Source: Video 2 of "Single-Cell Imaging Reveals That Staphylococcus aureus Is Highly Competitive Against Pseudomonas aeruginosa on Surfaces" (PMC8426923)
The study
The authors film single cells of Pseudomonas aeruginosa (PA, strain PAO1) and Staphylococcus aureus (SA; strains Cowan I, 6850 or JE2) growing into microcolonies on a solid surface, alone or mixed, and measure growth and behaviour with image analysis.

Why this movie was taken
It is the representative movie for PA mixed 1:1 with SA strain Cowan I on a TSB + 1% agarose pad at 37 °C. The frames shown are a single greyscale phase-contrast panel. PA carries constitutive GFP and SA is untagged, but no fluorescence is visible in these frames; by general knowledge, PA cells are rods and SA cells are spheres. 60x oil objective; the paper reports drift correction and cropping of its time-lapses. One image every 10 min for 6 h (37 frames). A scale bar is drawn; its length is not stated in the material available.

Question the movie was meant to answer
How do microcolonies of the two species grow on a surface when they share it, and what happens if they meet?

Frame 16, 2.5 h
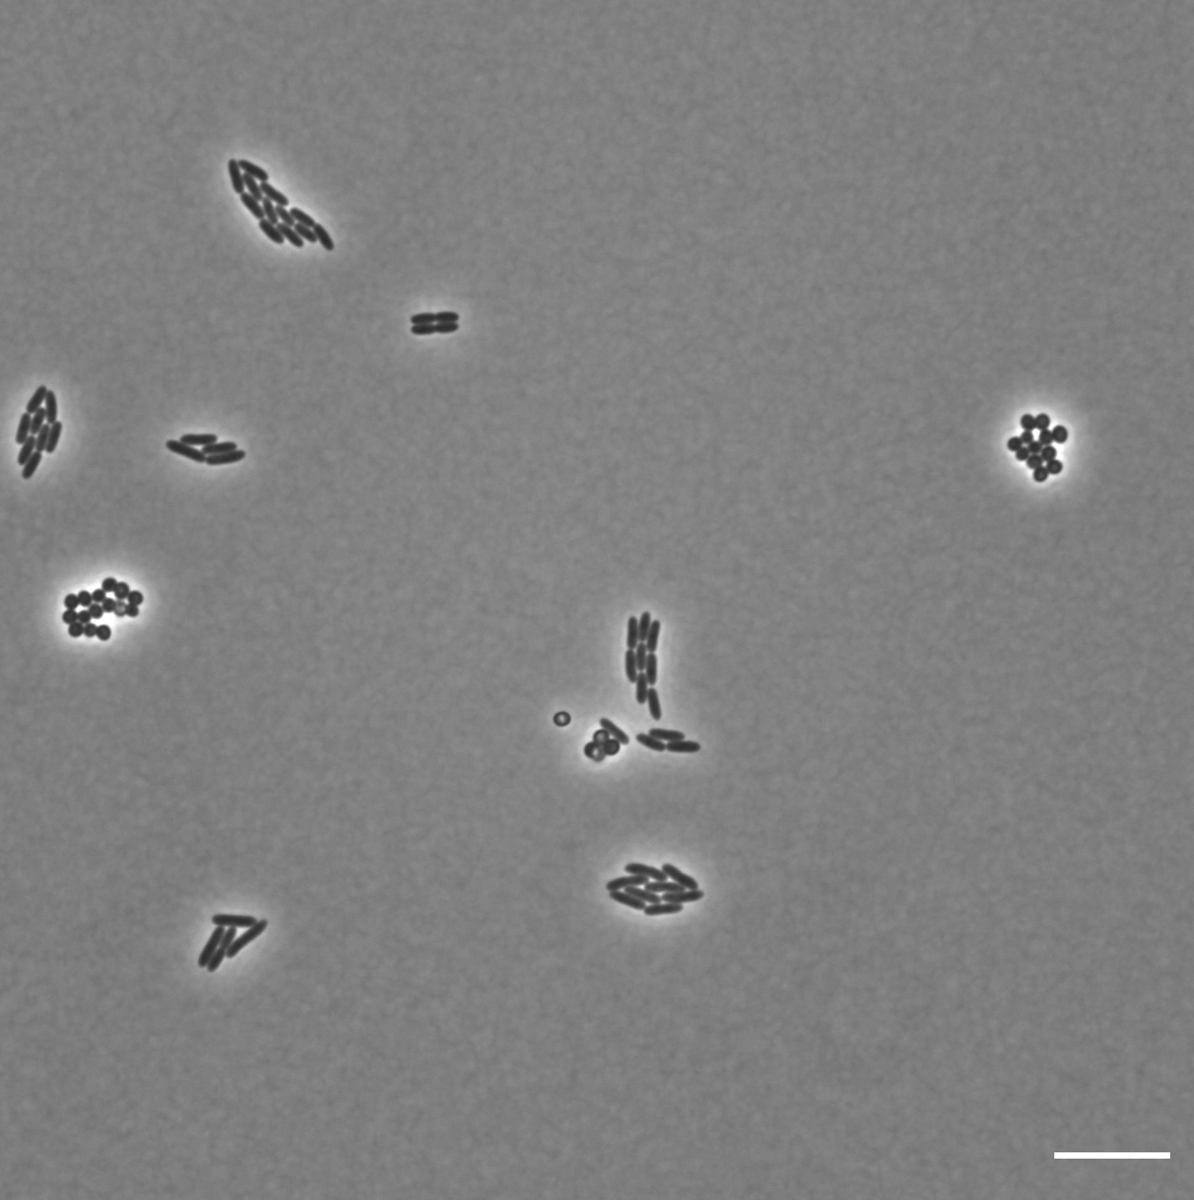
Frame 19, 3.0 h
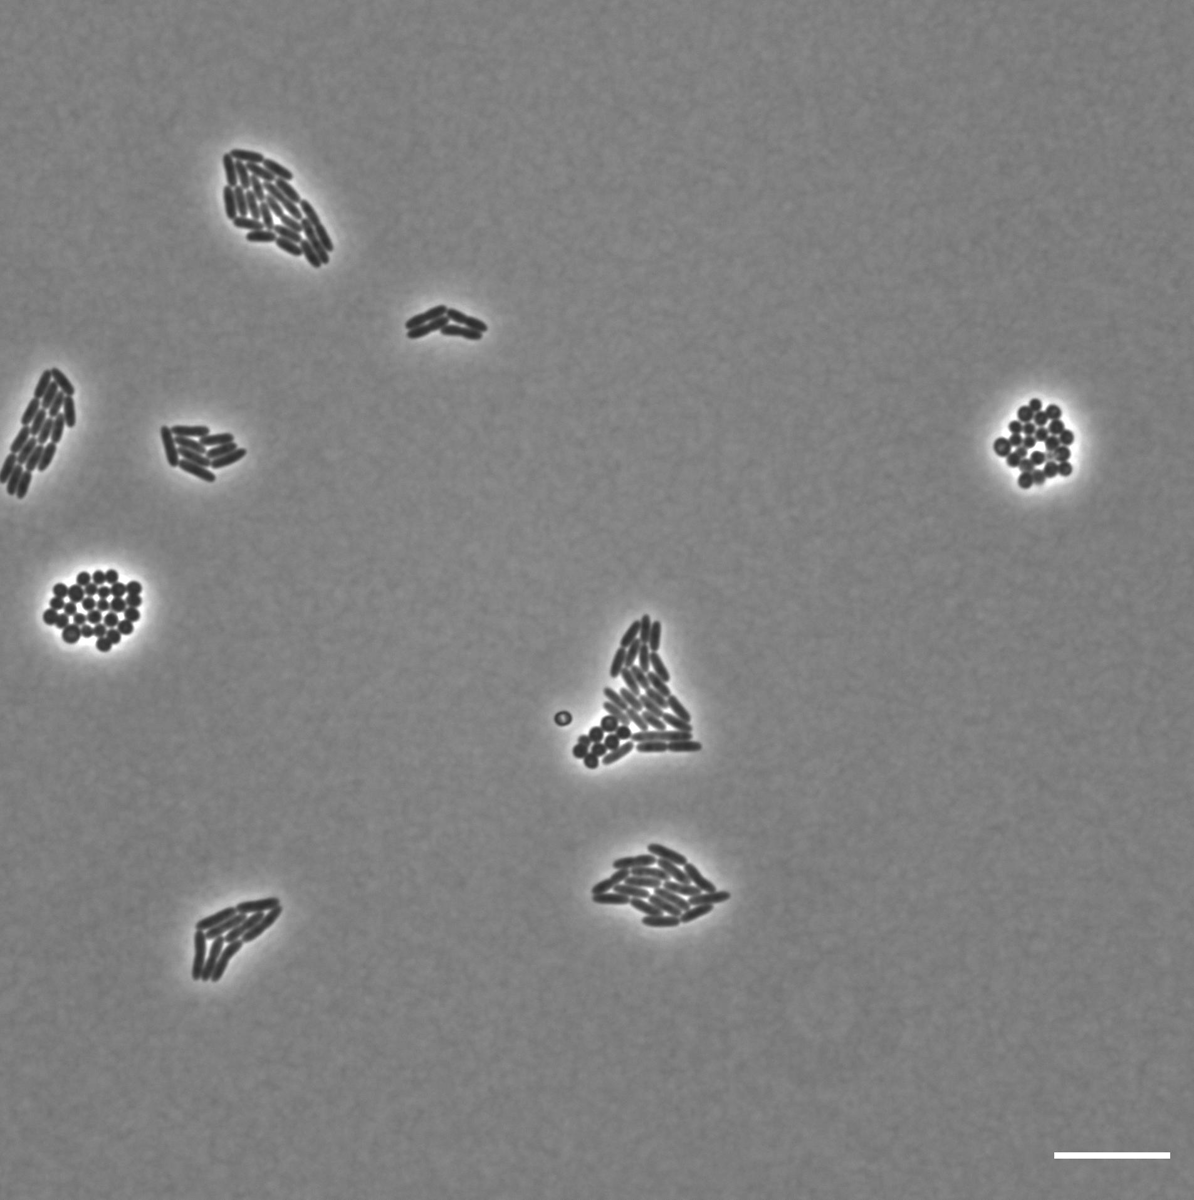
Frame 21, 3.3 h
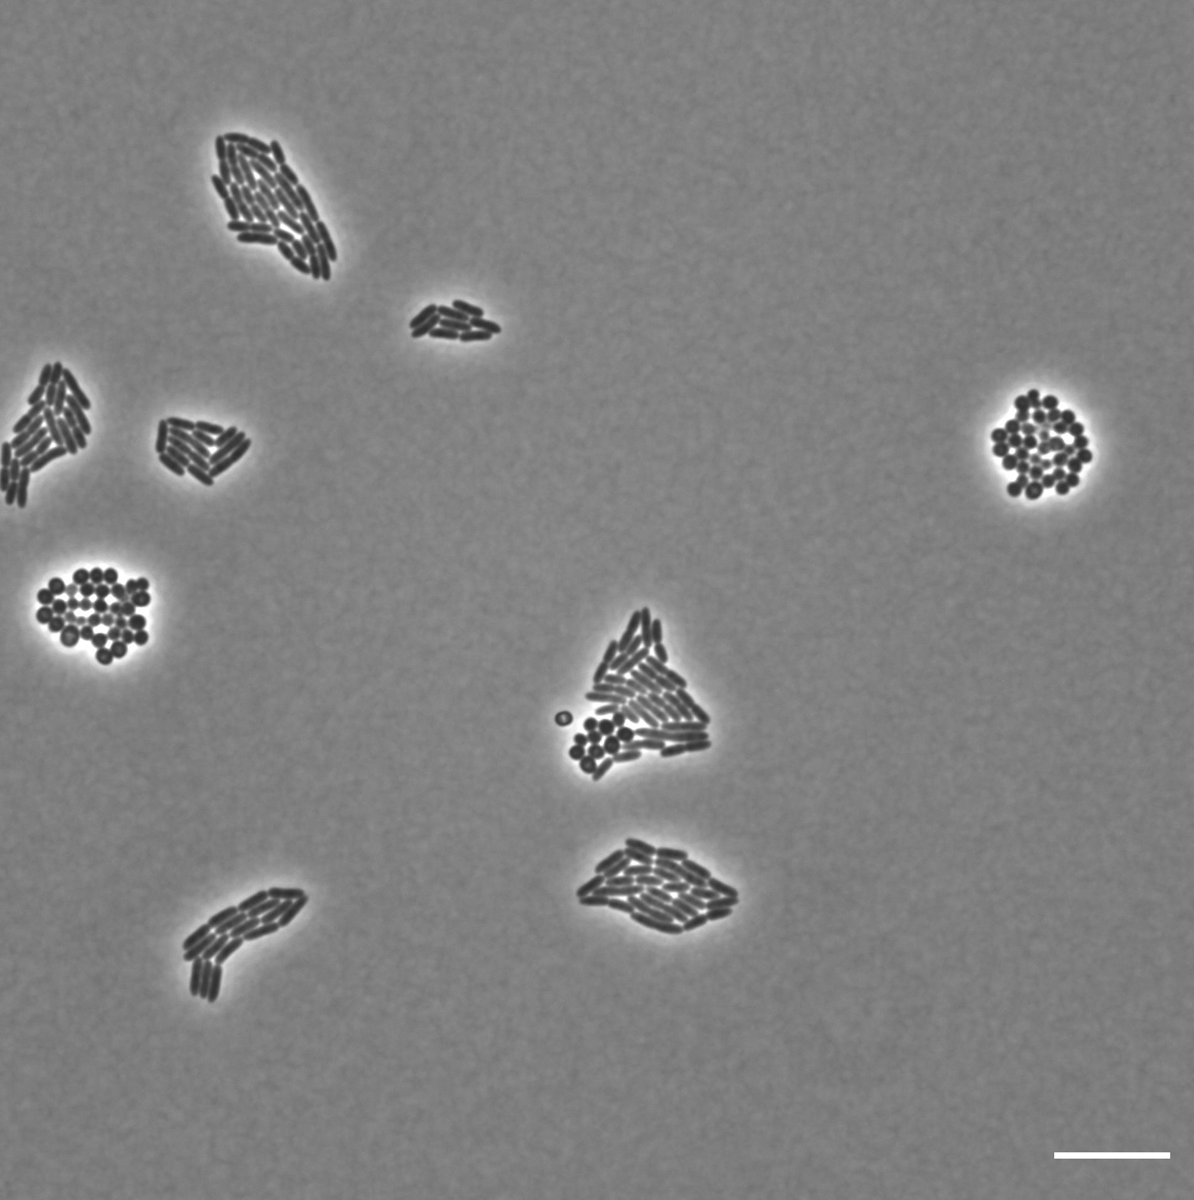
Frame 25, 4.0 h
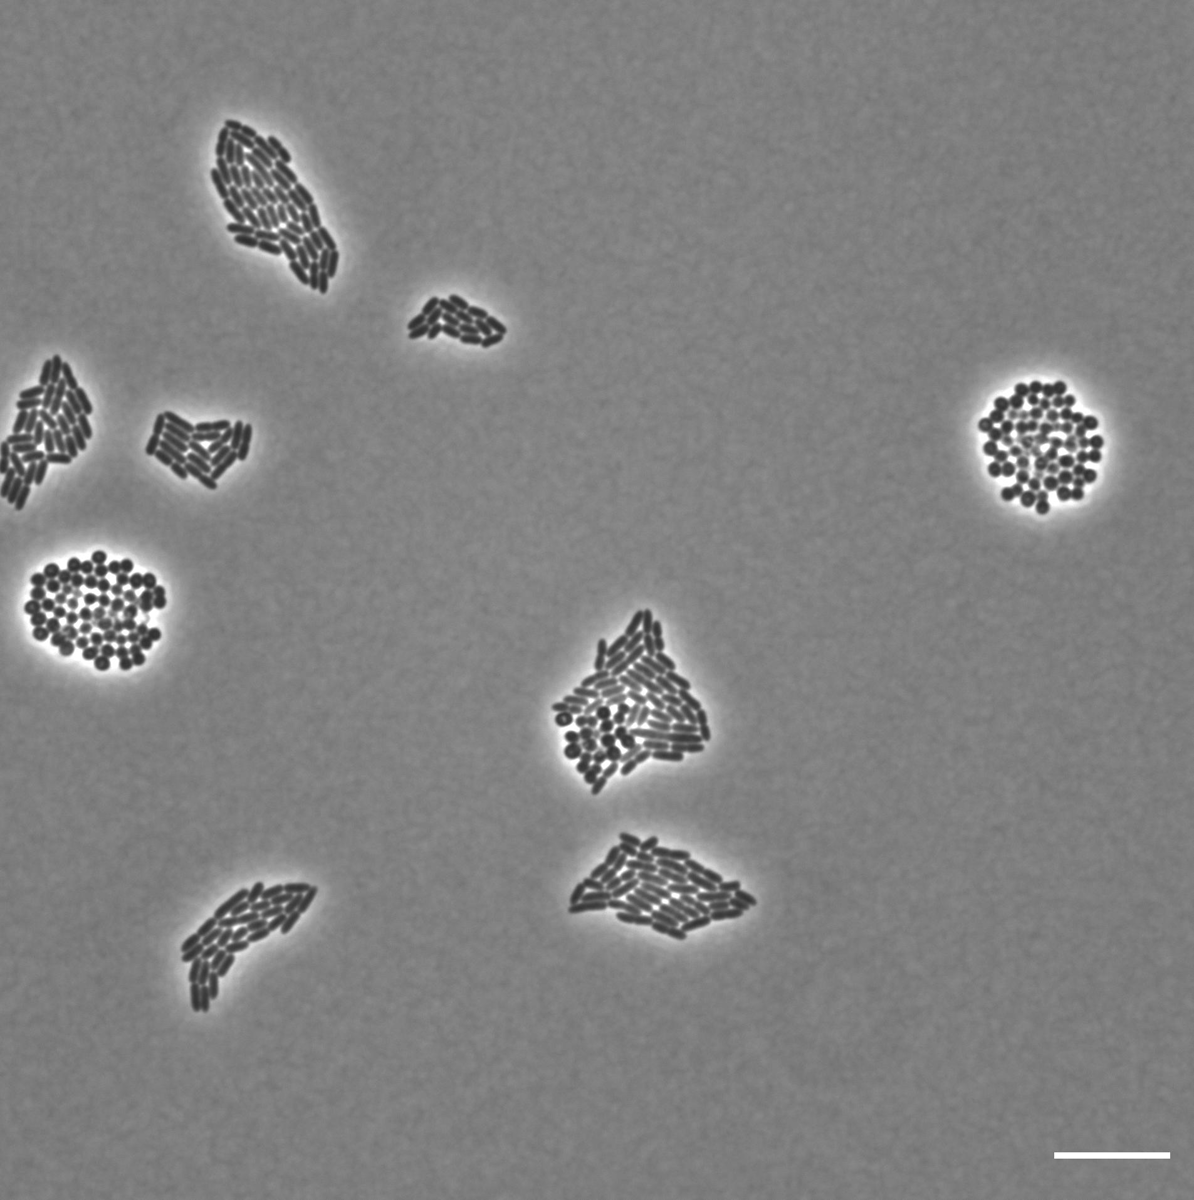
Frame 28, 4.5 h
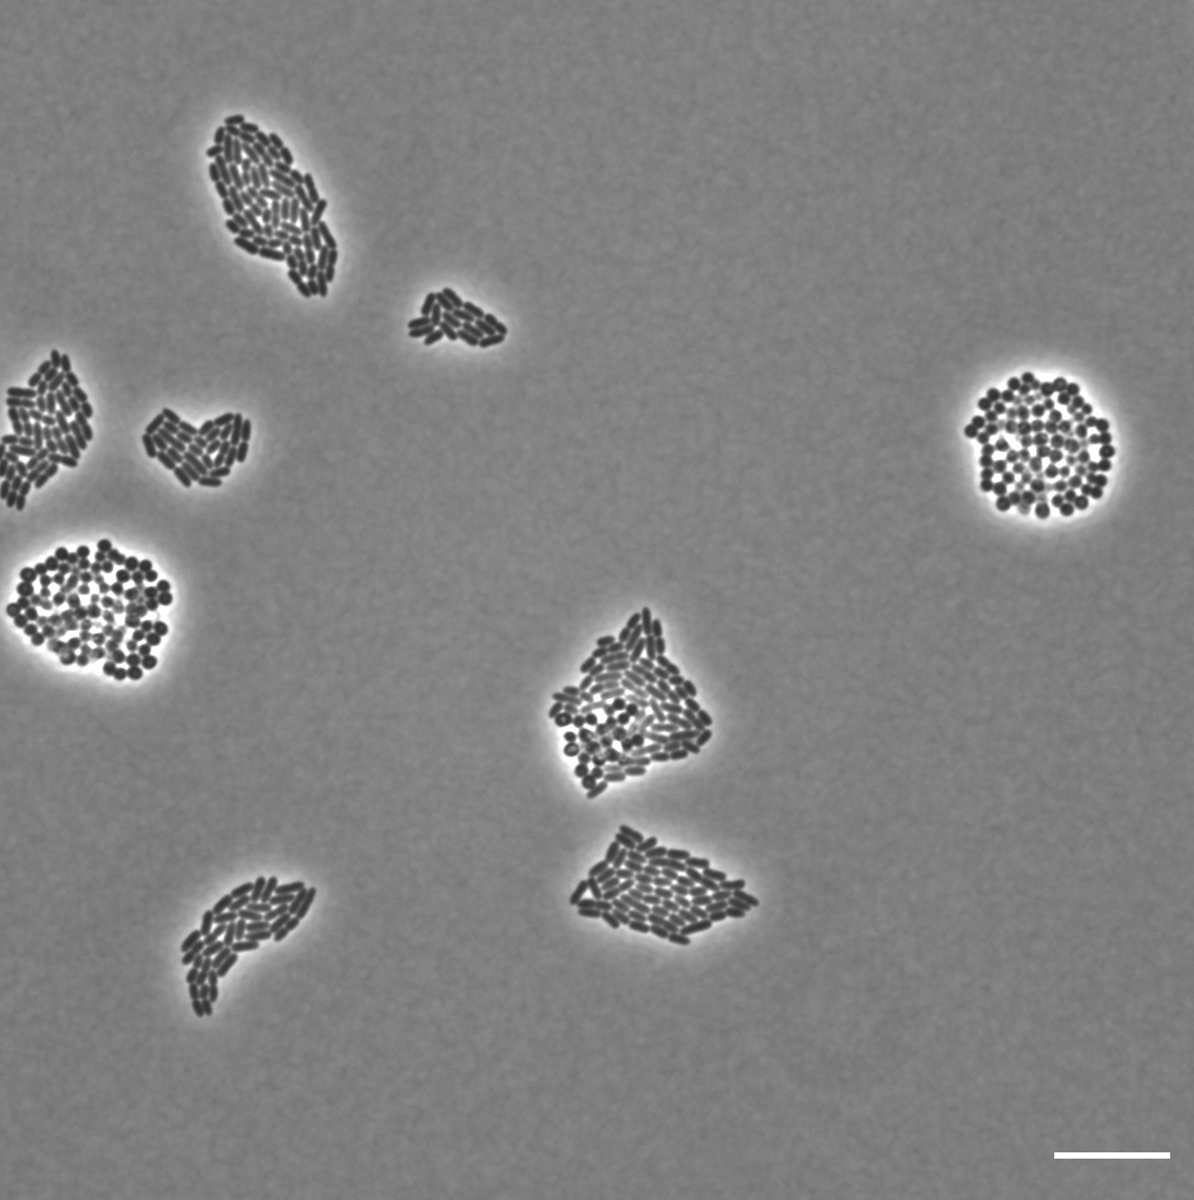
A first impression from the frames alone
Small and large rod rafts brake together at about 3.3 h while cocci slow less. Seen: rafts from about eight cells to several tens of cells drop from near-doubling per 30 min to slow growth within about 20 min of each other. A limit created inside each raft should strike the large ones first. Inference: the cue is shared across the pad. Falling oxygen fits because S. aureus can also ferment, but nutrient loss, a diffusing signal or a temperature change is possible. Rods filmed alone brake similarly, so the other species is not needed. The sharpness is surprising with so few cells in view; cells outside the field may dominate consumption.

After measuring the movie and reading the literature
All colonies hit the brakes within minutes together
About three hours into filming, all 20 rod-shaped colonies that could be tracked across four films abruptly stopped doubling every half hour, small and large ones in a film within minutes of each other, and round-celled neighbours slowed at the same moment but less; a shared shortage, probably of oxygen, would explain it but was not measured.

What cannot be tested comes first: nobody measured oxygen, varied it, or logged stage temperature, and there is one film per condition. The brake itself is solid; its cause is inferred.

In the main movie, 6 of 6 trackable isolated rods rafts, from eight cells to several tens, grow at 1.28-1.34 per hour and then drop to 0.21-0.34. Fitted breaks span frames 20.32-20.66, an SD of 1.4 min. Two further groups touching cocci were not measured. Including the other three movies, 20 of 20 tracked rafts brake, and pooled within movies the timing does not depend on raft size (r = -0.07, p = 0.78). The brake comes at 3.6 h with rods alone, 3.25 h with Cowan I, 3.1 h with 6850 and 3.0 h with JE2. S. aureus is not required.

Four of four pure cocci clusters brake within about 0.3 frame of the rods, falling 2.0- to 3.0-fold against about 4.6- to 5.9-fold for rods measured the same way. Clusters of 6850 later slow nearly as far as the rods. The unequal response rules out a changed frame interval; focus, brightness and threshold checks find no artefact.

Rods stop gaining mass before they stop dividing: by the authors' counts the eight-cell raft quadruples while its area rises 1.8-fold. This hides the brake in a cell-number plot.

A cue shared across the field is well supported. Oxygen is my best guess, at about 65%. Four pads share one sealed frame; the switch is as sharp as a high-affinity consumer would give; the biomass would need several times the dissolved oxygen but under 1% of the nutrients. Against it, channels were cut for air, the rods-alone field carried about twice the cover of the mixed fields when it braked, and rods partly re-accelerate in two movies, which loss of a preferred nutrient would also explain.

The supplement plots the cell-number curves of these movies, where a shoulder shows for rods alone, but I found no comment on it. Figure S1 reports one average rate per colony, which merges the fast and slow phases. Oxygen decline in sealed pads is a known hazard, so this is a new case of a known kind. What remains new is the sharpness, the independence of size, and the weaker matching brake in cocci. It is a caution for end-point fitness on sealed pads. Whether it changes the paper's competition result is open. An oxygen-sensing film, with total density varied, would decide the cause.

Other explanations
1. Loss of one preferred or trace nutrient (diauxie), about 18%. For: rods re-accelerate from 2 to 6-7 % per step in Video_1 and Video_3; sharp switch. Against: a roughly 5-fold stop in rich TSB is large for one substrate.
2. Temperature or stage event, about 7%. For: both species, all films within 3.0-3.6 h. Against: unequal response, no focus jump, break times 36 min apart. Not logged, so not excluded.
3. Diffusing inhibitor or quorum signal, about 6%. For: shared, and sharp if thresholded. Against: occurs with rods alone and hits cocci at once.
4. Limit inside each raft, about 2% for the brake. It predicts large rafts first; 20 rafts show no size trend. Local effects afterwards remain possible: smaller rafts keep a higher post-brake rate in the main film (r = -0.71, n = 6), but r = 0.02 (Video_1), -0.42 (Video_4), and -0.96 in Video_3, which rests on a raft distorted by cocci.
5. Splice or changed frame interval, about 2%: contradicted by the unequal response.
6. Suppression of PA by S. aureus: not needed for the brake, since 4 of 4 tracked rafts brake with PA alone, though later.

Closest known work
Nearest opened: PMC3073907 says sealed agar pads have oxygen 'in gradual decline'. Same: proposed cause. Differs: mycobacteria, no timing or synchrony.
PMC11445780 (opened in part): same lab, PA and S. aureus on sealed four-pad frames with air channels; mean area curves, growth mostly at 2-7 h. Differs: 70% TSB; no per-colony synchrony or oxygen explanation in the passages read (its figures were not viewed).
PMC10873284 (opened at keywords): P. fluorescens on gene-frame agarose; calls entry into stationary phase 'highly variable' with access to nutrients and oxygen. Differs: opposite on synchrony; minimal medium.
PMC5705914 and PMC8407424: abstracts only; oxygen-limited arrest and respiration at nanomolar oxygen.
Left as new: the measured sharpness (minutes), independence of raft size, and the matching but weaker brake in cocci. Ten searches at most were possible, so absence in print is not shown.

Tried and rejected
Splice, focus, background and threshold artefacts: not supported. Size-dependent brake: not found, n = 20. Soft-saturation resource model: worse fit. A fixed in-view biomass at the brake: fails for PA alone, 11.3% against 5.5-6.4%. Automatic cell counting failed on touching cells and is unused. Closing-based cocci areas were noisy and replaced by texture footprints. Post-brake rates of two rafts (Video_1 raft 5, leaving view; Video_3 raft 3, near cocci) are invalid; only their break times are used. A fixed-clock trigger is weakened, not excluded.

